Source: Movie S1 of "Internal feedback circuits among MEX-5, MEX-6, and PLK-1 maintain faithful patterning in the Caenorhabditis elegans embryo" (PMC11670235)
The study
The authors compare two closely related RNA-binding proteins, MEX-5 and MEX-6, in the early Caenorhabditis elegans embryo. They use endogenously tagged strains, live imaging, photobleaching, mutants and simulations to ask how the two proteins are distributed and move in the cytoplasm.

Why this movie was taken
It is part of the basic description of the two tagged proteins in otherwise unperturbed embryos. Two panels are shown side by side, each with one embryo filmed by epifluorescence time-lapse during the first division. Panel A (left) is the mNG::mex-6 strain and panel B (right) the mNG::mex-5 strain; in each, the endogenous protein is fused to mNeonGreen (green; brighter means more tagged protein). Labels mark anterior on the left and posterior on the right of each panel. No clock or scale bar is visible in the frames supplied, and the frame interval is not stated in the text available. It is not stated whether the two embryos are aligned in time or shown at matched brightness.

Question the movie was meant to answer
How is each protein distributed along the anterior-posterior axis during the first division, does this change over time, and how do the two proteins compare?

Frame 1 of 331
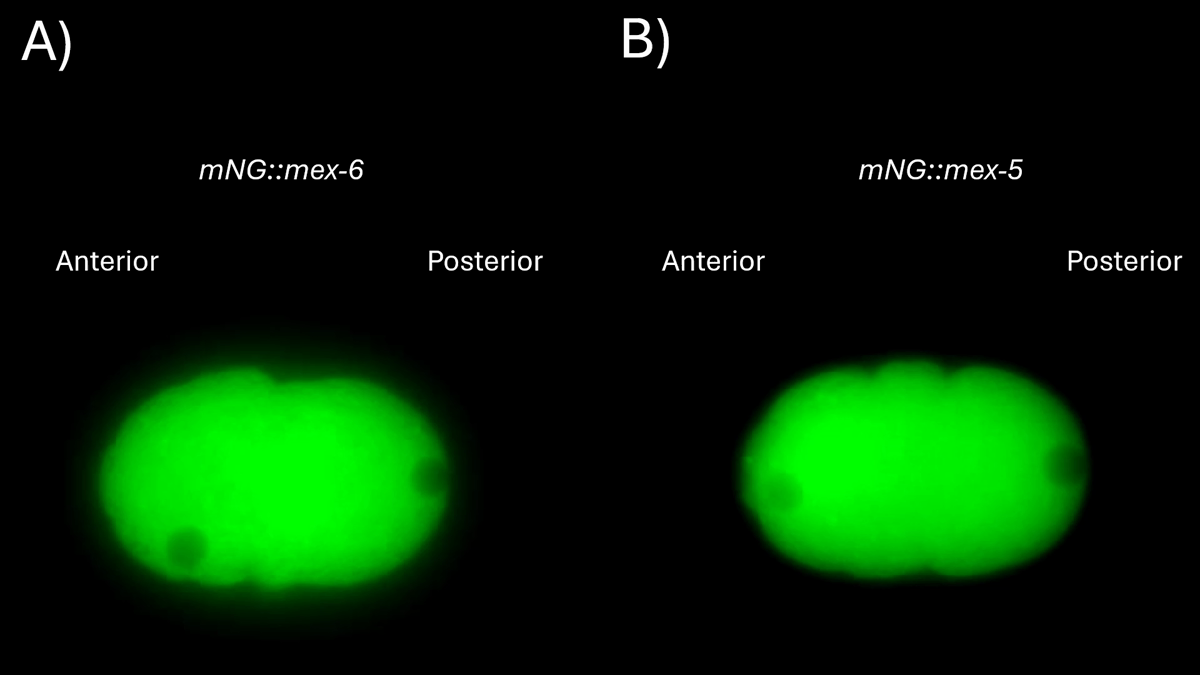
Each panel shows a one-cell *C. elegans* zygote preparing for an asymmetric division into a larger anterior AB cell and a smaller posterior P1 cell. MEX-5 and MEX-6 are closely related zinc-finger RNA-binding proteins that help keep germline factors in the posterior. Earlier work on MEX-5 showed that the sperm centrosome cue polarises the cortex, and that posterior PAR-1 kinase then phosphorylates MEX-5, loosening its hold on slow, probably RNA-containing complexes. MEX-5 then diffuses faster in the posterior and accumulates in the anterior, without needing local synthesis or destruction. The movie asks whether MEX-6 does the same.

Both zygotes are before pronuclear meeting. Each has two round, dim pronuclei that largely exclude the tagged protein, presumably the oocyte's in the anterior and the sperm's against the posterior pole. The notched surface near mid-embryo fits actomyosin contractions during polarity establishment. MEX-6 fills the cytoplasm with no anterior bias, and its signal is strongest centrally to slightly posterior, partly because the embryo is thickest there in epifluorescence. MEX-5 is also everywhere but appears slightly stronger in the anterior half, perhaps an incipient gradient. The display is near saturation and matched brightness is not stated, so neither shallow gradients nor relative protein amounts can be judged yet.

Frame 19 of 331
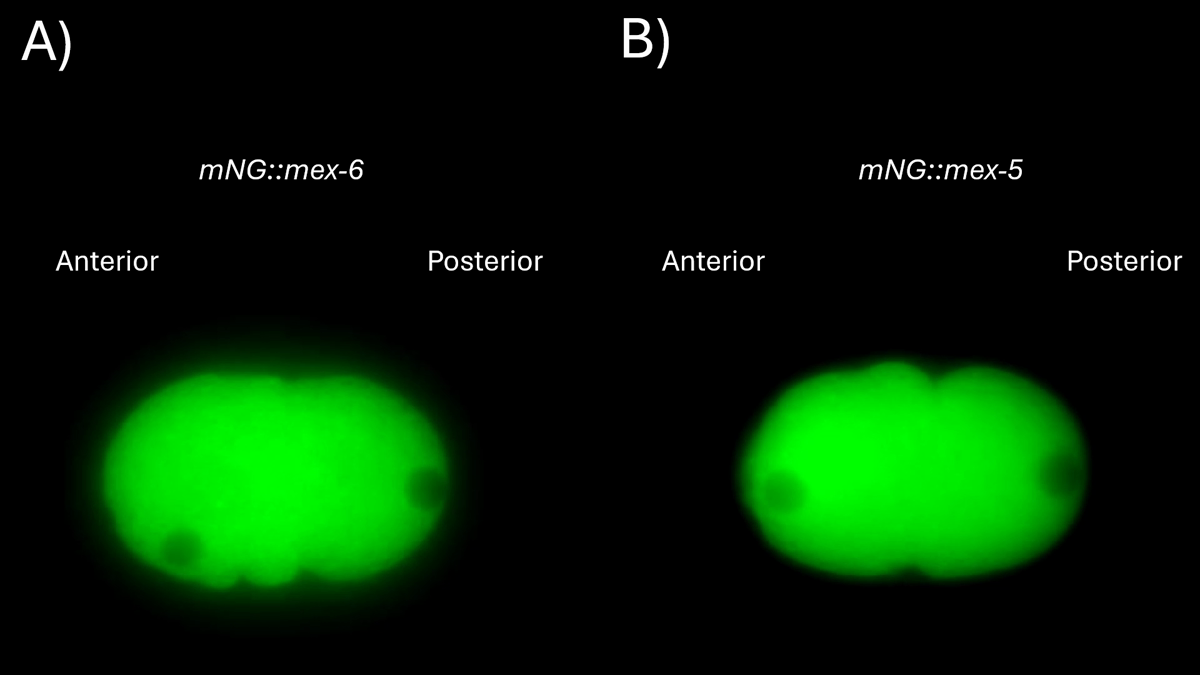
Both zygotes are still establishing polarity, and the actomyosin cortex of the MEX-5 zygote is drawing into a clearer pseudocleavage constriction. Its several shallow notches give way to one deeper indentation just posterior of mid-length, opposed by another across the cell. In the MEX-6 zygote no single constriction has formed: one flank smooths while clefts and bulges keep remodelling on the other. The posterior surface is smooth in both, as expected if contractile cortex has cleared toward the anterior under the centrosome cue; myosin itself is not visible here.

The pronuclei have not begun long-range migration: the sperm pronucleus sits only slightly farther from the posterior pole, and the oocyte pronucleus is nearly stationary.

MEX-5 keeps its slight anterior bias. MEX-6 falls by about 6% in the posterior cytoplasm while its anterior level holds, so its strongest signal moves from centre-posterior to mid-embryo and the two halves become equal. This is probably the first anterior redistribution, through PAR-1-dependent mobility differences as known for MEX-5. With the centre of the cell saturated and the embryo changing shape, this remains tentative.

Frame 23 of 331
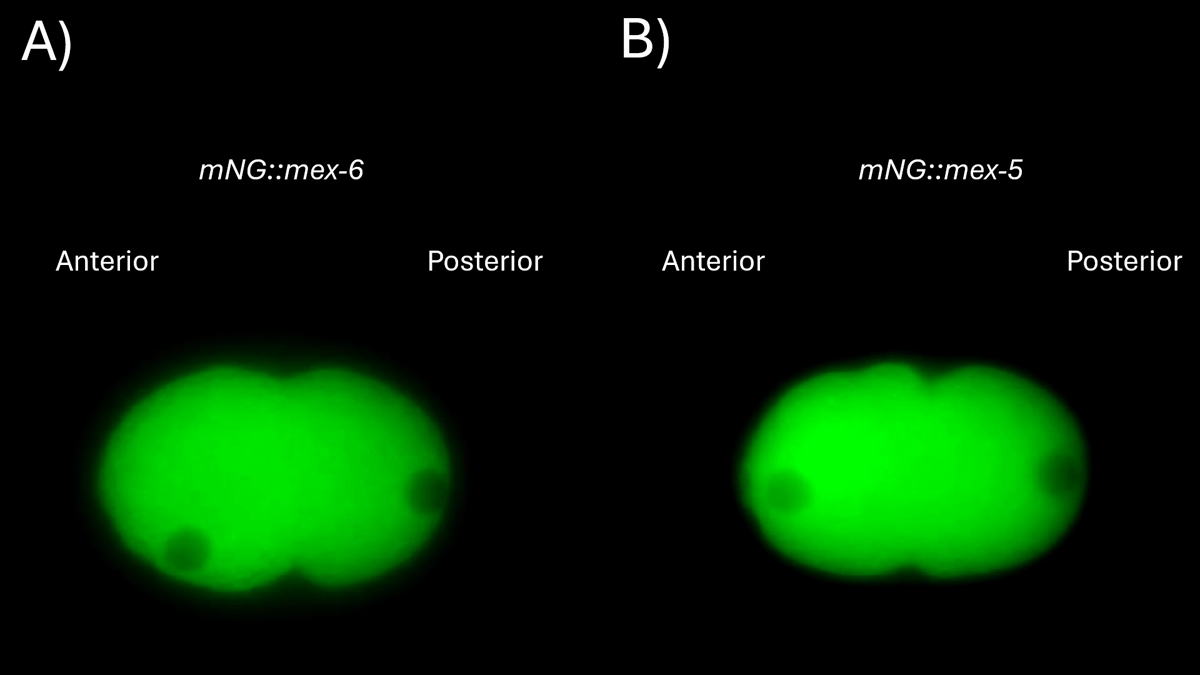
The MEX-6 zygote now shows one pseudocleavage furrow: the bulges between its mid-embryo clefts are gone, leaving a single pair of opposed indentations just posterior of mid-length. This fits an actomyosin-rich anterior cortex meeting a relaxed posterior cortex, so polarity establishment is probably well advanced. How the clefts merged is not seen, because this interval is a single step of the recording and the whole MEX-6 embryo and its surrounding haze dim abruptly in it, by about 9%, while the MEX-5 embryo does not. That is too sudden for bleaching or protein loss; a change of focus or illumination, or a gap in the recording, is more likely, and could also account for part of the change in outline.

MEX-6 now has a slight anterior bias: its signal is strongest in the anterior and central cytoplasm and falls off behind the furrow. The direction agrees with the earlier hint of redistribution, and faster MEX-6 diffusion in the posterior would explain it, but the loss of saturation at the same moment also makes the gradient easier to see, so this step alone is weak evidence.

The MEX-5 zygote barely changed, keeping its furrow and mild anterior bias. Both sperm pronuclei remain near the posterior pole, so any MEX-6 redistribution precedes long-range pronuclear migration.

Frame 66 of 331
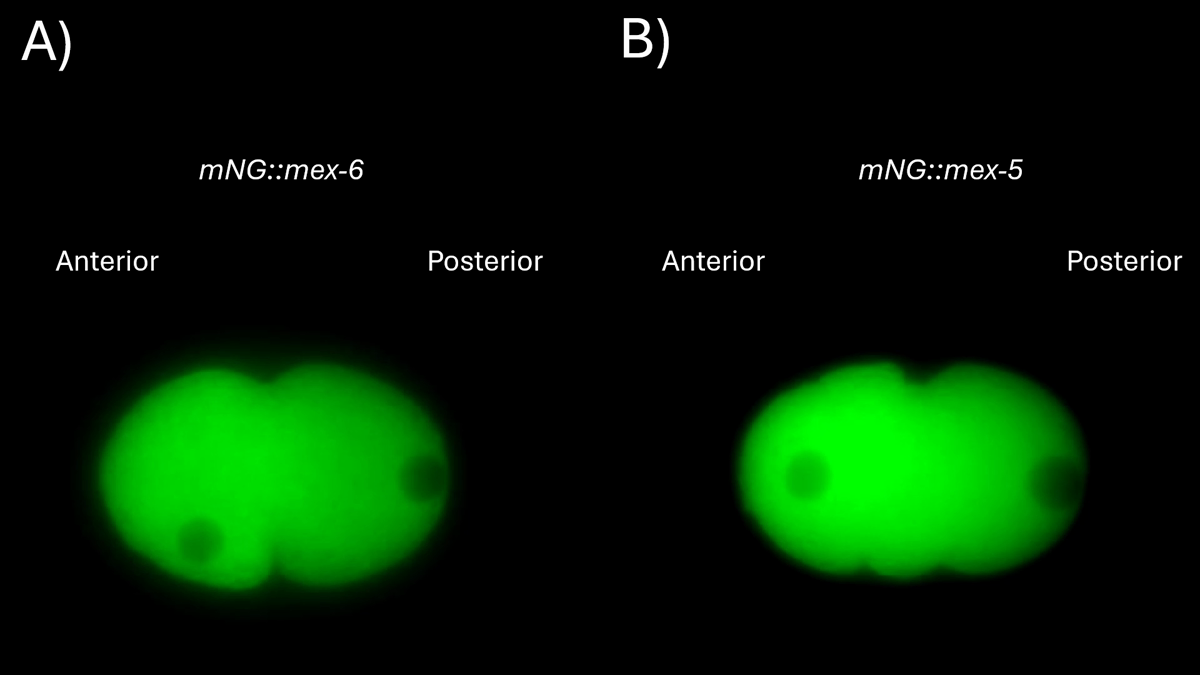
Both zygotes are steepening their anterior-posterior gradients while the pseudocleavage boundary advances anteriorly. MEX-5 falls across the posterior half, by about 12% midway along it, and rises by a few percent in the unsaturated flanks of the cytoplasm just ahead of the furrow, so its saturated anterior zone widens toward mid-cell. Opposite trends on the two sides favour redistribution over uniform bleaching or protein loss, though saturation hides the size of the gain. MEX-6 shows the same polarity: its anterior holds steady while its posterior loses about 11%, giving a plain contrast across its furrow. Both fit a PAR-1-driven mobility difference; earlier work reports that PAR-1 phosphorylates MEX-6 as well as MEX-5 [PMC6451319], but mobility is not measured here.

The furrow moves from just posterior of mid-length to about the middle in the MEX-6 zygote, and the MEX-5 zygote's main cleft deepens and shifts the same way, as expected if contractile cortex is still retreating anteriorly.

The oocyte pronuclei have started inward slowly, more obviously in the MEX-5 zygote, perhaps carried by posterior-directed cytoplasmic flow or early dynein pulling along sperm-centrosome microtubules. The sperm pronuclei stay near the posterior pole, so both gradients are developing well before the pronuclei meet.

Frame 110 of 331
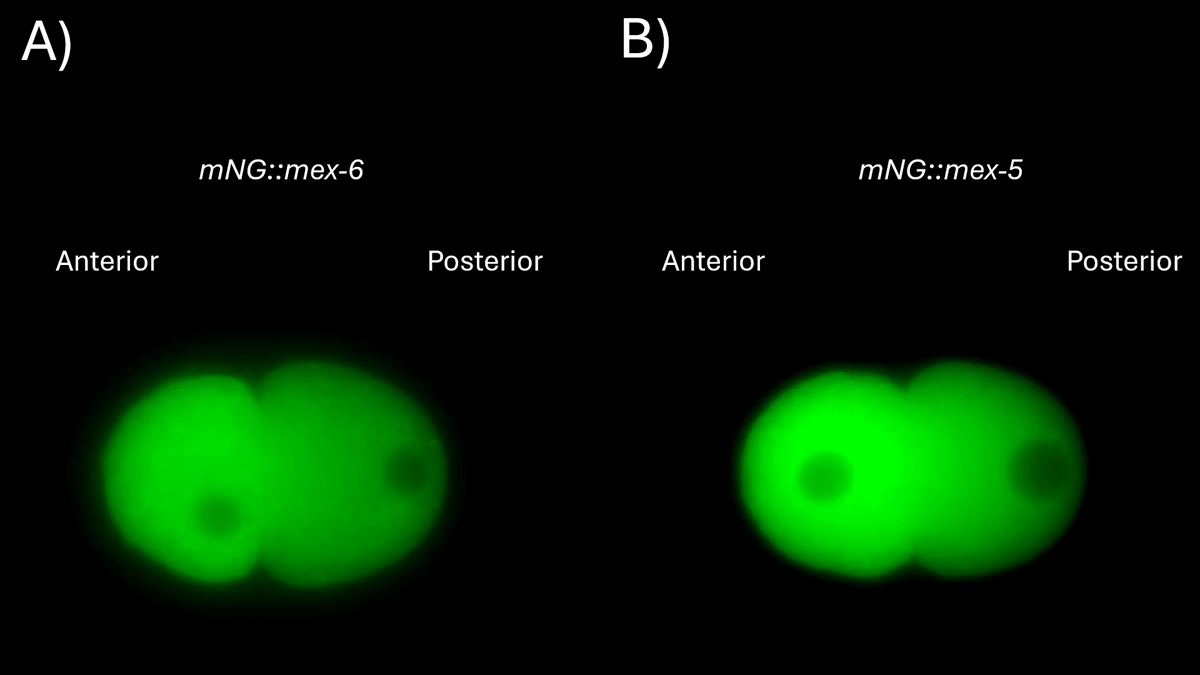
Both zygotes are nearing the end of polarity establishment: each now has one deep pseudocleavage furrow and a clear anterior-high gradient. In the MEX-5 zygote, the remaining side notches resolve early into a single cleft at mid-length. The MEX-6 furrow sharpens more than it deepens and settles slightly anterior of the middle. The cytoplasm stays continuous between the furrow tips, so these gradients persist without a membrane barrier, as expected if differences in mobility maintain them.

MEX-5 keeps falling in the posterior while the anterior stays near display saturation and edges up in its unsaturated flanks. MEX-6 also declines posteriorly, by about 13%, but its anterior level is unchanged, so bleaching alone does not explain the contrast. As displayed, the two gradients are about equally steep, each roughly 1.35 times brighter in the anterior than in the posterior, although MEX-5 saturation makes its value a minimum.

The sperm pronuclei now leave the posterior pole, mostly late in the interval, while the oocyte pronuclei creep inward. Dynein and sperm-aster microtubules probably drive this. The MEX-5 zygote's oocyte pronucleus also enlarges, consistent with nuclear import before mitosis. Pronuclear meeting is still ahead.

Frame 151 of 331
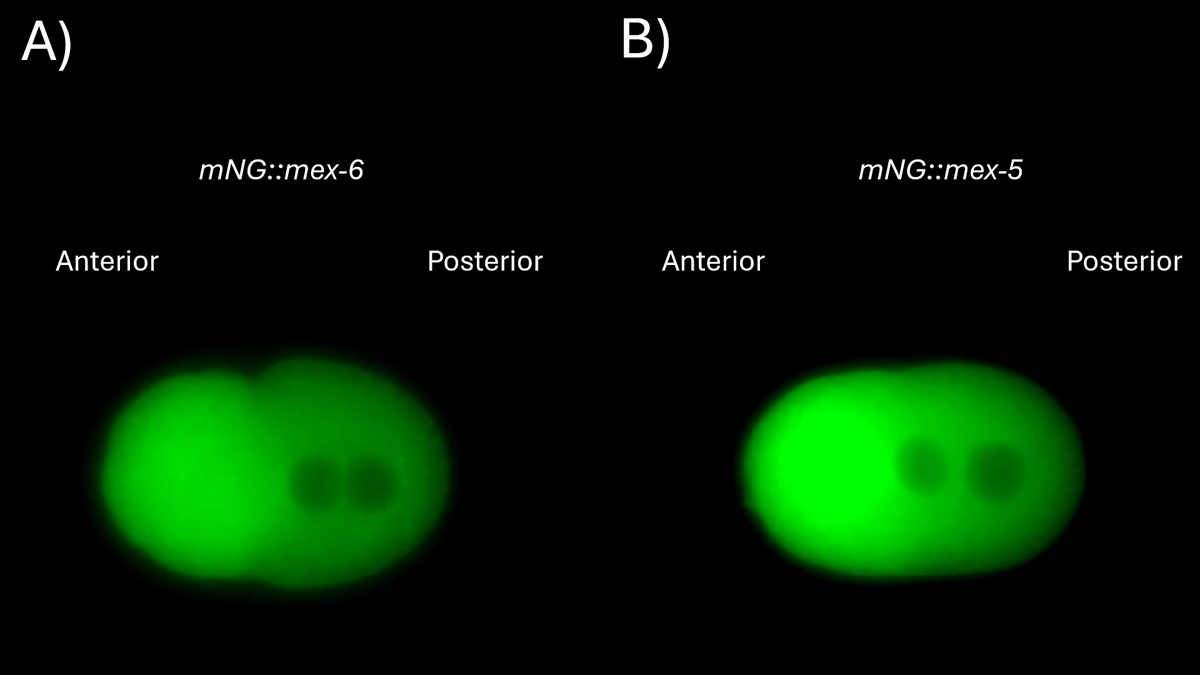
Both zygotes are bringing their pronuclei together while the pseudocleavage furrow relaxes and the gradients steepen strongly. The oocyte pronucleus creeps at first, then speeds up toward the sperm pronucleus, as expected when dynein carries it along sperm-aster microtubules and captures more of them as it nears the centrosomes. In the MEX-6 zygote it crosses the furrow plane, and the pronuclei are now touching or nearly so in the posterior half. In the MEX-5 zygote it deforms while moving, perhaps under pulling forces, and a gap remains.

The MEX-5 zygote's furrow relaxes to a shallow waist, whereas the MEX-6 zygote keeps a cleft on one flank as the other flattens; this fits declining cortical contractility as polarity passes from establishment to maintenance. Meanwhile posterior MEX-6 falls by about a fifth with its anterior level unchanged, and MEX-5 falls similarly in the posterior while its saturated anterior zone grows, partly because the pronucleus vacates it. Both proteins therefore become more anterior-enriched while the constriction weakens and a pronucleus crosses the cytoplasm. This strengthens the case that protein mobility, rather than geometry, shapes the gradients, though mobility is not measured here.

A few faint MEX-6 puncta appear near the sperm pronucleus and posterior cortex, perhaps P granules.

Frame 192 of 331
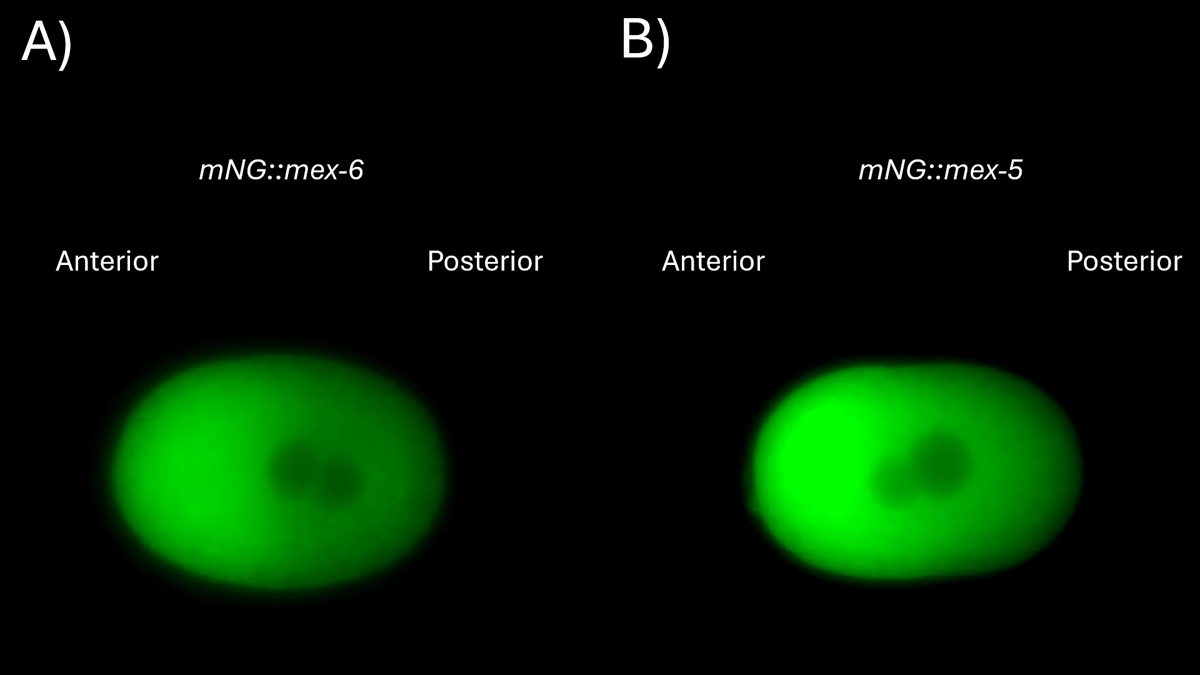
Both zygotes have joined their pronuclei and are moving the pair toward the cell centre, as needed to position the spindle. The MEX-5 oocyte pronucleus closes its gap early by moving posteriorly, then the pair reverses together and reaches mid-length. It tilts noticeably only at the end, probably as rotation of the centrosome-bearing complex begins. The MEX-6 pair pauses briefly after contact, then drifts steadily anteriorly but remains slightly posterior of centre. Dynein pulling on microtubules probably drives both movements; centrosomes are unlabelled. The pronuclei still exclude the tagged proteins, so nuclear envelope breakdown is not evident.

The MEX-6 furrow relaxes into a smooth oval and the MEX-5 zygote's shallow waist all but disappears, yet both proteins stay anterior-enriched, now grading smoothly across unconstricted cells, so a cleft is not required. MEX-5's saturated zone shrinks as the pronuclei push into it, and anterior MEX-6 dims slightly, probably through bleaching. In cytoplasm beside the pronuclei, both proteins fall proportionately more in the posterior than in the anterior, so the gradients are being held or still steepening rather than weakening.

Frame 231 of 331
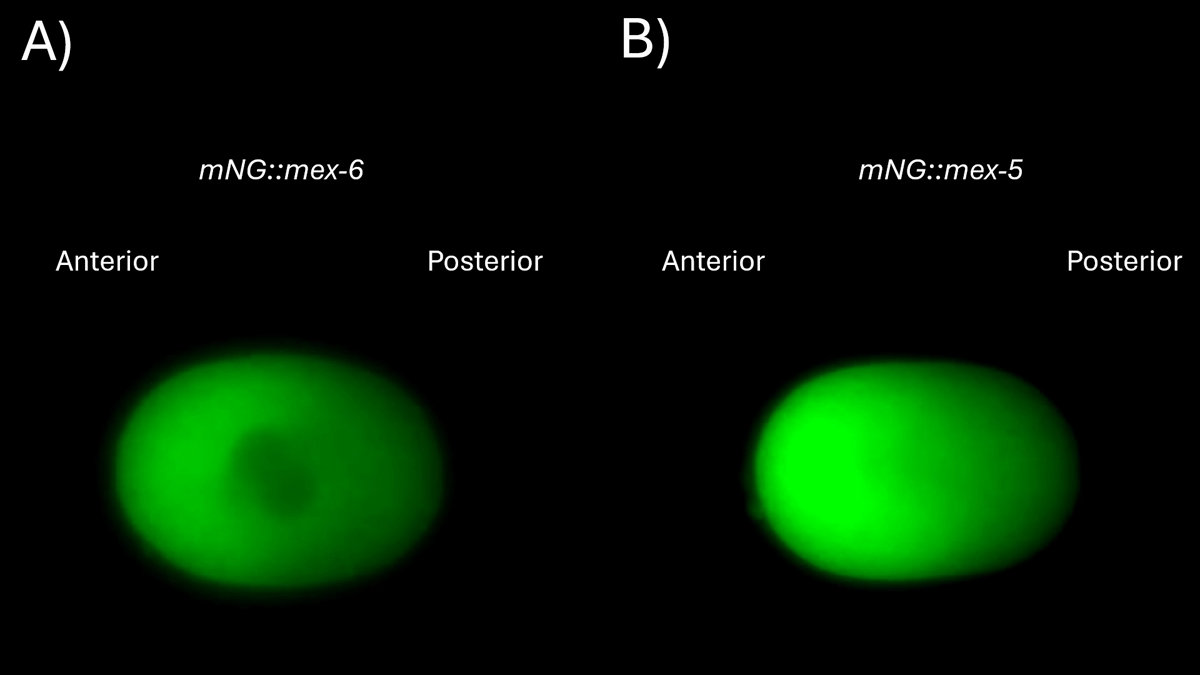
The MEX-5 zygote has entered mitosis ahead of the MEX-6 zygote. Its pronuclei tilt further off the anterior-posterior axis and their outlines merge. The protein-excluding region then fades quickly to a barely visible dimming, so tagged MEX-5 most likely enters as the nuclear envelopes become permeable; focus loss is less likely because the cell edge stays sharp. A spindle is presumably assembling there, but is unlabelled.

The MEX-6 pair migrates anteriorly to the cell centre while tilting progressively, and goes on tilting once there. Dynein-driven rotation probably turns the centrosomes toward the long axis. The pronuclei look slightly larger only from a single step at which the whole MEX-6 embryo also dims, so a focus change explains that better than nuclear growth. These pronuclei still exclude MEX-6, so the embryos are not at the same cell-cycle stage.

Both gradients persist. MEX-5 now grades almost smoothly through the former nuclear region and drops further posteriorly while its anterior remains saturated, so mitotic entry does not erase its polarity. MEX-6 keeps its anterior bias despite slight overall dimming, part of it in that one step.

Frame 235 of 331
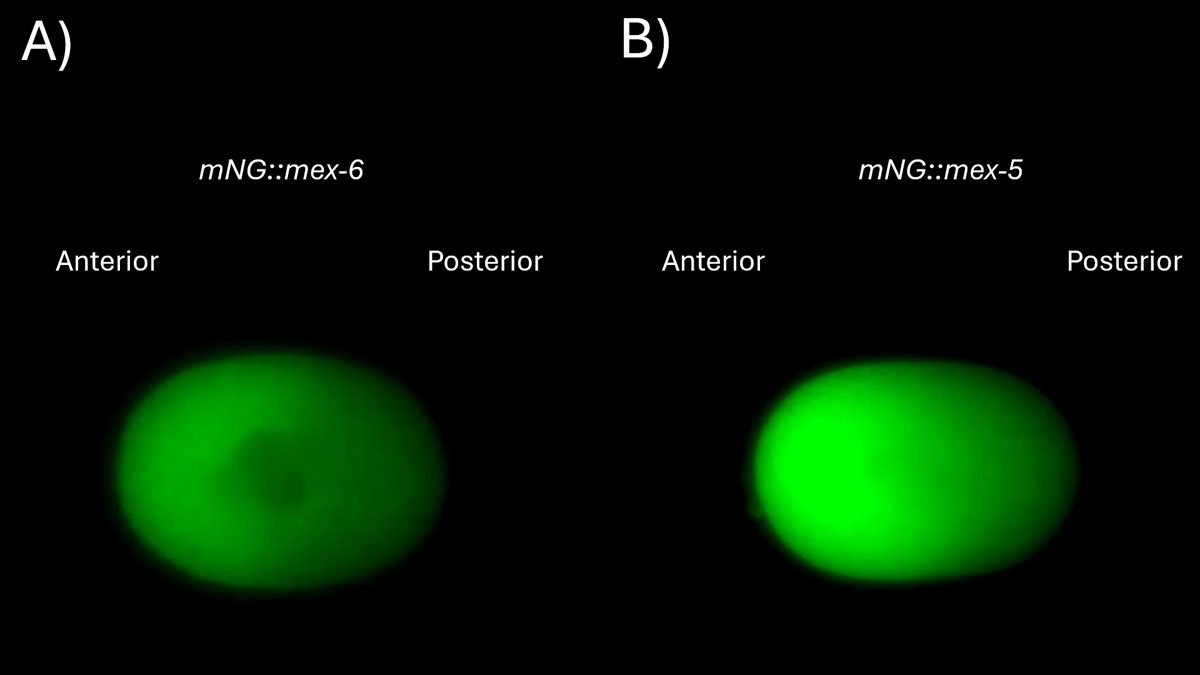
The MEX-6 zygote is probably now entering mitosis, as the MEX-5 zygote did shortly before. Its paired pronuclei lose their crisp shared outline, and the contrast with the surrounding cytoplasm weakens, most plainly along their posterior side. This fits MEX-6 beginning to leak in as the nuclear envelopes become permeable. Exclusion is not yet gone: a shallow dim zone remains, with a small darker core toward its posterior end, perhaps the last well-sealed nuclear volume or condensed chromosomes. A slight focus shift could also blur the boundary.

The whole MEX-6 embryo dims by about 11% in a single step, anterior and posterior alike, too abruptly for protein turnover or bleaching; an illumination or focus change, or a gap in the recording, is more plausible. Its anterior bias survives.

The MEX-5 zygote is essentially unchanged. Its gradient holds after apparent envelope breakdown, with only a faint dim patch near mid-cell where the nuclei were, possibly the assembling spindle and chromosomes.

